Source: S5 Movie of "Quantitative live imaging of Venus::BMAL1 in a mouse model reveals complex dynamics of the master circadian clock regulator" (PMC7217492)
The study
The authors used CRISPR/Cas9 to make a mouse whose endogenous BMAL1, a transcription factor of the circadian clock, carries the yellow fluorescent protein Venus at its N-terminus (Venus::BMAL1). They film and measure the tagged protein in brain slices, cartilage and cultured cells to learn where it is, how much there is and how it behaves over time.

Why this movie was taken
Having followed the protein over circadian time, the authors looked at it on another time scale, the cell cycle. The cells are primary articular chondrocytes isolated from the femoral heads of 5-day-old knock-in mice and grown in a dish; whether this culture is homozygous is not stated. Single panel, live confocal imaging at 37 °C with 514 nm excitation. Yellow is Venus::BMAL1 fluorescence; no separate DNA or membrane marker is shown. The printed clock runs from 0 to 606 min over 102 frames, about 6 min per frame. No scale bar.

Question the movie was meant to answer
How do the distribution and intensity of Venus::BMAL1 within a cell behave before, during and after cell division?

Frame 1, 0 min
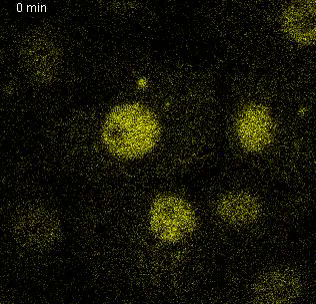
These chondrocytes are all in interphase, holding most of their BMAL1 in intact nuclei. Venus::BMAL1 fills round to oval nuclei well above a faint surrounding haze. In the study's spectral imaging of such chondrocytes, most cytoplasmic fluorescence was autofluorescence, so the haze probably contains little BMAL1. Darker patches inside several nuclei are probably nucleoli, from which the protein is largely excluded.

From other work, BMAL1 enters nuclei on its own and draws its partner CLOCK in with it (PMC8983044). The dimer binds E-box DNA to drive genes including Per and Cry, whose products return to repress it over about 24 hours. BMAL1-CLOCK stays on DNA for only about 4 s in fibroblasts (PMC8983044), so a mobile nucleoplasmic pool fits the diffuse filling here.

The nuclei differ severalfold in brightness. Cells in an unsynchronised culture could differ in clock phase, expression level or nuclear volume, but dim, soft-edged nuclei may simply lie off the confocal plane. The small bright body beside the largest nucleus could be a micronucleus or an autofluorescent granule.

Division tests this arrangement: when the nuclear envelope breaks down, BMAL1 could disperse through the cell, stay on the condensed chromosomes or be degraded, and the daughters must then re-import or resynthesise it. No cell shows signs of mitosis yet, so this is the baseline.

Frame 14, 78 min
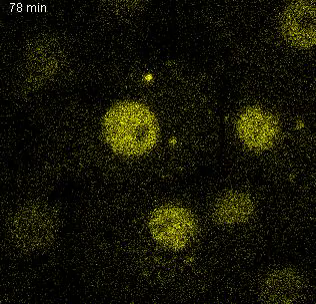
The cells remain in interphase with BMAL1 still concentrated in their nuclei, but the nucleus of the largest cell appears to be rotating inside its cytoplasm. Its dark, presumed nucleolar patch stays put for about 24 minutes, then travels from one side, along the lower edge, to the lower part of the opposite side, about 140° by 78 minutes, while the nucleus barely shifts. Different nucleoli passing through the focal plane could mimic this, but the stepwise path favours rotation. In other cultured cells, dynein pulling on microtubules and actin forces coupled to the nuclear envelope turn nuclei this way; which acts here is unknown.

A small granule beside this nucleus moves independently, at first in the opposite sense to the nucleolus, so it is not fixed to the nuclear surface. It and the brighter body nearby are more likely mobile, autofluorescent vesicles such as lysosomes than micronuclei.

BMAL1 shows no sustained gain, loss or dispersal in any nucleus, so the pre-division distribution is stable over this hour.

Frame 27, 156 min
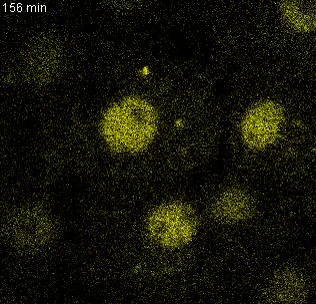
The largest cell is still in interphase, and its nucleus keeps turning in the same sense before nearly stopping. Its presumed nucleolus swings about a fifth of a turn in the first 24 minutes, then only rocks back and forth by a few tens of degrees. The patch keeps its size and distance from the nuclear edge, which strengthens the case for rotation. A burst followed by a stall suggests that the cytoskeletal forces on the envelope have become balanced. The persisting nucleolus argues against late prophase, when nucleoli normally disassemble.

The nearby small granule darts toward and away from the nucleus, dimming at times as it probably leaves the focal plane. This fits motor-driven vesicle transport. The neighbouring nucleus elongates and tilts, through deformation or reorientation, and another nucleus is carried partly out of the field, probably as its cell moves.

BMAL1 remains concentrated in every nucleus without clear gain or loss, so neither turning nor reshaping detectably disturbs its nuclear retention.

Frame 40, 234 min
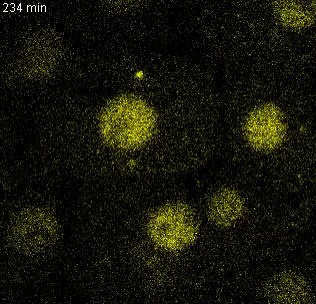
The cells stay in interphase with BMAL1 held in their nuclei, and the largest cell's nucleus has not settled as I suggested: it resumes turning, in the same sense and faster. From 156 to 192 minutes its presumed nucleolus passes from the upper right over the top to the left side, under the lower edge and back up to the right, nearly 300° in 36 minutes at an almost constant distance from the nuclear edge. This ordered path supports rotation about an axis near the viewing direction. In the fastest stretch it covers over 80° between frames, so a second nucleolus taking over there cannot be excluded.

The patch then fades on the right, shows clearly on the left at 222 minutes and blurs again, so the nucleus may also tilt, carrying the nucleolus out of the focal plane. Its return argues against lasting nucleolar disassembly on entry to mitosis.

The motion is not shared by the whole dish: the bright nucleus below keeps its nucleolar patch on the same side, while the neighbour to the right alternately lengthens and rounds as it reorients.

A small granule beside the largest nucleus vanishes between 180 and 192 minutes as one appears beneath it, probably the same vesicle relocated, though a second entering focus is possible.

BMAL1 shows no sustained gain, loss or dispersal, so the pre-division baseline holds.

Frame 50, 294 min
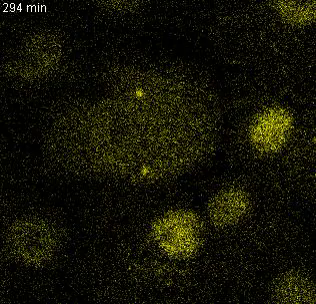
The largest chondrocyte has entered mitosis: its nuclear envelope has broken down, releasing BMAL1 into the whole cell. The nucleus is still intact and sharply bounded at 288 min, but by 294 min it has gone, and the once-faint cytoplasm glows out to the cell's edges, more weakly in the left lobe, which may be thinner. Because the cytoplasm gains signal while neighbouring nuclei stay bright, drifting focus or bleaching cannot explain this.

Mixing within one six-minute interval suggests most BMAL1 was soluble, held in place by the envelope and nuclear import. The signal summed over the cell's area changes by only a few percent, so dilution into a larger volume accounts for the dimming and no large loss is visible in this plane. No bright chromosome-shaped signal remains, so BMAL1 is not detectably enriched on mitotic chromatin; a small bound fraction could be hidden in the haze.

Preparation shows in the half hour before breakdown. From 264 min the nucleus shrinks by roughly 15% in area without dimming, possibly because it contracts or rises as the cell rounds up. The presumed nucleolus passes along the lower edge from 258 to 276 min and is lost at 282–288 min, consistent with prophase disassembly, although earlier fading proved reversible. Both granules persist, so their signal is not part of the freely mixing pool, supporting autofluorescent vesicles.

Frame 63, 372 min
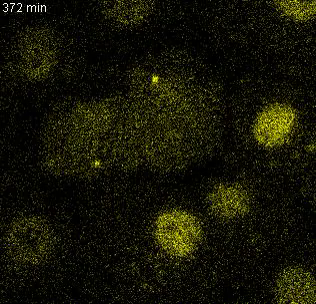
The chondrocyte divides, sharing its dispersed BMAL1 between two daughters that have not yet clearly rebuilt a nuclear pool. The cell draws in to a compact oval by 306–312 min, then lengthens and indents along its sides by 318 min, fitting anaphase and early furrowing. The furrow is deep by 324 min and by 330 min a wide dark gap separates the daughters, presumably cut by an actomyosin ring, though a thin bridge could lie out of focus. The gap narrows by 342 min and by 348 min they touch again as they spread, not a failed division.

The daughters glow about equally, as expected when a soluble protein is split passively; the right one is slightly larger, so it probably inherits somewhat more. Each receives one granule. At 312–318 min a band across mid-cell is about a quarter brighter than its flanks. It could be chromosomes retaining some BMAL1, but it stays at the cleavage plane as the cell elongates instead of splitting in two, and at 300 min the midline is slightly dim, so thicker cytoplasm is as likely.

In other cells the envelope reforms within minutes of anaphase, yet BMAL1 stays mostly diffuse about 40 minutes after separation. Re-import therefore seems slow, perhaps limited by lingering mitotic phosphorylation or slow restoration of import. Pairing with CLOCK is an unlikely limit, because BMAL1 enters nuclei without it (PMC8983044). A faint brighter patch in the left daughter at 372 min could be early import, but barely exceeds the noise.

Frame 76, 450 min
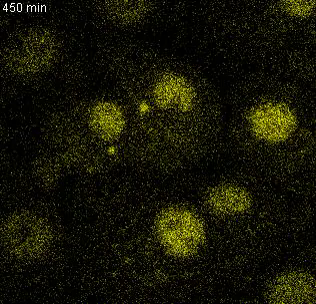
Both daughter chondrocytes are rebuilding their nuclear BMAL1 pool, reversing the mitotic dispersal. Venus::BMAL1 gathers as a soft patch in the left daughter by 378 min, becomes clear in both by 390 min, and then fills well-defined nuclei that brighten up to 450 min. The left nucleus forms where its faint patch lay at 372 min, so that probably was early import.

The cytoplasm dims as the nuclei fill, while the signal summed over the pair rises only a few percent, so re-import of inherited protein explains most of the recovery and little new synthesis is needed. Both daughters recover nearly together, as expected if they inherited similar BMAL1 and import machinery. Accumulation over an hour or more suggests gradual import. The nuclei hardly widen after about 420 min, so their BMAL1 concentration is rising, not just their volume; delayed envelope sealing cannot be tested without a marker.

The indentation in the right daughter's nucleus, first clear at 432 min and present again at 450 min, could be a re-forming nucleolus or a lobed envelope. The smaller granule drifts toward the left nucleus, while the larger leaves the edge of the right nucleus to lie between the daughters. They therefore move separately, consistent with vesicle transport rather than a shared regathering.

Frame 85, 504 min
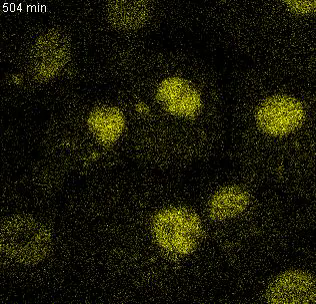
Both daughter chondrocytes keep concentrating BMAL1 in their nuclei, and by 504 min Venus::BMAL1 there is nearly as bright as in the brightest undivided neighbour. The nuclei brighten by about a fifth to a quarter without widening and their edges sharpen, so BMAL1 concentration is probably rising. The haze over the right daughter's cytoplasm thins, which still favours import of inherited protein, though new synthesis could contribute. The bright neighbours gain only about 7%, so focus alone is unlikely to explain this. Because the daughter nuclei are smaller than both bright neighbours, similar brightness need not mean equal amounts of BMAL1.

The right daughter's notch lies on the lower edge to 456 min, on the upper edge at 462–474 min and on the right flank at 480–486 min. By 504 min the nucleus is elongated, with a shallow waist between two brighter halves. A turning nucleus with a nucleolus near its edge could give this sequence, but so could a lobed envelope changing shape, and more than one indentation may be involved.

The small granule nears the left nucleus, then moves away by 486 min. Both granules look faint by 504 min, probably having left the focal plane.

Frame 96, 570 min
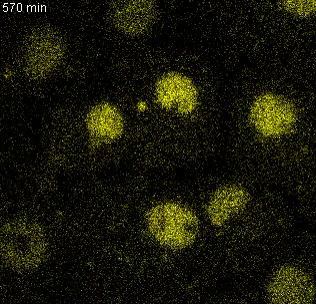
The daughter chondrocytes have largely restored the interphase arrangement, but their refilling slows at different times. The left nucleus gains only a few percent of Venus::BMAL1 after 504 min and stays level with its bright undivided neighbours. The right nucleus brightens by about 15% more, becomes the brightest in the field by about 552 min and then levels off. The haze over its cytoplasm thins further, so import of inherited protein probably continues there, although a better-focused nucleus could contribute. Once level, import and synthesis are probably close to balanced by export and degradation, or the inherited pool is simply mostly back inside.

The right daughter's notch is plain on its right flank at 516–534 min, blurs around 546–558 min and is clear on the lower edge by 570 min. Its return argues against a lasting rounding-up; a re-formed nucleolus near the edge or a persistent envelope fold, carried around as the nucleus turns, fits better.

Both granules come back sharply, supporting excursions out of focus. The small one moves up to the left nucleus by 546 min and is no longer distinct at 570 min. Undivided cells keep BMAL1 nuclear while the narrow lower nucleus flexes and reorients.

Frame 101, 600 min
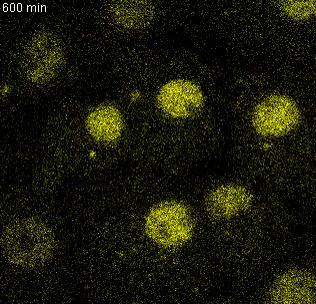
The daughter chondrocytes hold their restored arrangement: BMAL1 stays concentrated in both nuclei without a clear further gain, and only thin haze remains in the cytoplasm. This supports the plateau, about five hours after the envelope broke down. Mitosis therefore displaced BMAL1 without lasting visible depletion, although one focal plane cannot show whether the total per cell doubled back.

The right daughter's notch moves from the lower edge toward the right flank by 582 min, closes to a smooth outline with a dim patch just inside it at 588 min, then opens again lower right by 594–600 min. A dark feature that can lie just inside the edge or reach it slightly favours a nucleolus against the envelope, but a fold passing through the focal plane is not excluded.

The small granule reappears below the left nucleus from 582 min, while the larger one blurs and shifts away from the right nucleus. A similar speck emerges beneath the undivided right neighbour, so such granules need not be products of division, which fits vesicles. The narrow lower nucleus swings from tilted to nearly horizontal, keeping its BMAL1.

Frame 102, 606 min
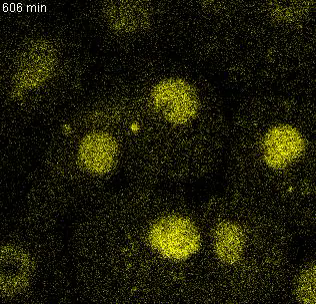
The daughter chondrocytes still hold BMAL1 in their nuclei, but nearly every nucleus has shifted or reshaped far more than in earlier steps. A common displacement could come from the dish, yet the left daughter's nucleus moves much further than its sister's and the narrow lower nucleus turns from near-horizontal to upright. The cells have therefore moved relative to one another, perhaps over more than the nominal six minutes, so I would not infer a speed.

Brightness also jumps in opposite directions. Both daughter nuclei look about a quarter larger in area and 12–15% dimmer, while the bright undivided nuclei gain 12–25% and the haze strengthens across much of the field. The upper right neighbour fades sharply. A changed focal plane is likelier than real gain or loss of BMAL1; continued nuclear growth over an unrecorded interval could explain the daughters' dilution.

The right daughter's dark feature now indents its lower left side and still opens to the edge, so it does not settle between nucleolus and envelope fold, nor can one frame prove it is the same structure. Granules near the daughters persist, but the jump obscures their identities.

Overall, BMAL1 stays nuclear before division, disperses at envelope breakdown without clear chromosome enrichment, and refills both daughter nuclei.

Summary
BMAL1, a clock transcription factor, is concentrated in chondrocyte nuclei and largely kept out of presumed nucleoli. This distribution depends on the nuclear envelope and continued import. From 0 to 288 min, the largest cell held BMAL1 in its nucleus, which turned repeatedly in one sense and shrank by roughly 15% in area in the last half hour. By 294 min its envelope had evidently broken down and Venus::BMAL1 had spread through the cell. The cell was most compact at 306–312 min, began furrowing by 318 min, and showed two separate daughters by 330 min. BMAL1 stayed mostly diffuse until 372 min, gathered in the left daughter by 378 min and in both by 390 min. As these nuclei brightened through 450 and 504 min, the cytoplasm dimmed, which suggests that inherited protein was imported, with little need for new synthesis. The left nucleus nearly levelled off after 504 min; the right kept rising until about 552 min. The abrupt jump at 606 min shifts cells and apparent brightness but does not alter this pattern. Undivided neighbours kept BMAL1 nuclear throughout.

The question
The movie answers the distribution question clearly for one division, and the intensity question partly. BMAL1 is nuclear before division (0–288 min), dispersed during mitosis (294–330 min), shared about equally between daughters, and nuclear again afterwards (378–606 min). Local intensity falls abruptly at 294 min and reaches or passes that of bright undivided neighbours by 504–570 min. The signal summed over the dividing cell stays within a few percent across envelope breakdown and division and rises by under 10% in the next five hours, no more than neighbouring nuclei do. Dilution and re-import therefore explain most of the change, with no sign of bulk degradation or of a doubling. A single plane with an autofluorescent background cannot give true BMAL1 per cell, so modest degradation or synthesis remains possible. A band about a quarter brighter lies across mid-cell at 312–318 min; without a DNA marker, weak chromosome binding and the exact mitotic stages are unresolved.

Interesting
1. Nuclear BMAL1 returns late: accumulation is first convincing about 45 min after the daughters separate, and takes two to three hours more to level off. Clock-target transcription may therefore restart late. The delay is clear in this cell, but its cause is unknown. Phosphorylation or slow recovery of import is possible; CLOCK pairing is unlikely to be the limit, since BMAL1 enters nuclei alone and draws CLOCK in (PMC8983044). Filming BMAL1 with an import reporter and an envelope marker would separate these.

2. The daughters regain a mother-like nuclear brightness in smaller nuclei. Their combined nuclear area about equals the mother's, which implies a somewhat smaller combined volume if the shapes are similar, so recycled protein might nearly suffice. I am moderately unsure, because nuclear height is unknown. Volumetric imaging with cycloheximide added after division, or a photoconvertible tag, would distinguish old from new BMAL1.

3. The mother's nucleus turns in the same sense in bursts for hours before division, including nearly 300° from 156 to 192 min, while the bright lower nucleus keeps its own nucleolar patch on the same side over 156–234 min. Turning might reflect cytoskeletal remodelling before mitosis, but with one division the link is speculative. Tracking chromatin and nucleoli in three dimensions across many cells, with dynein or actin inhibition, would test it.

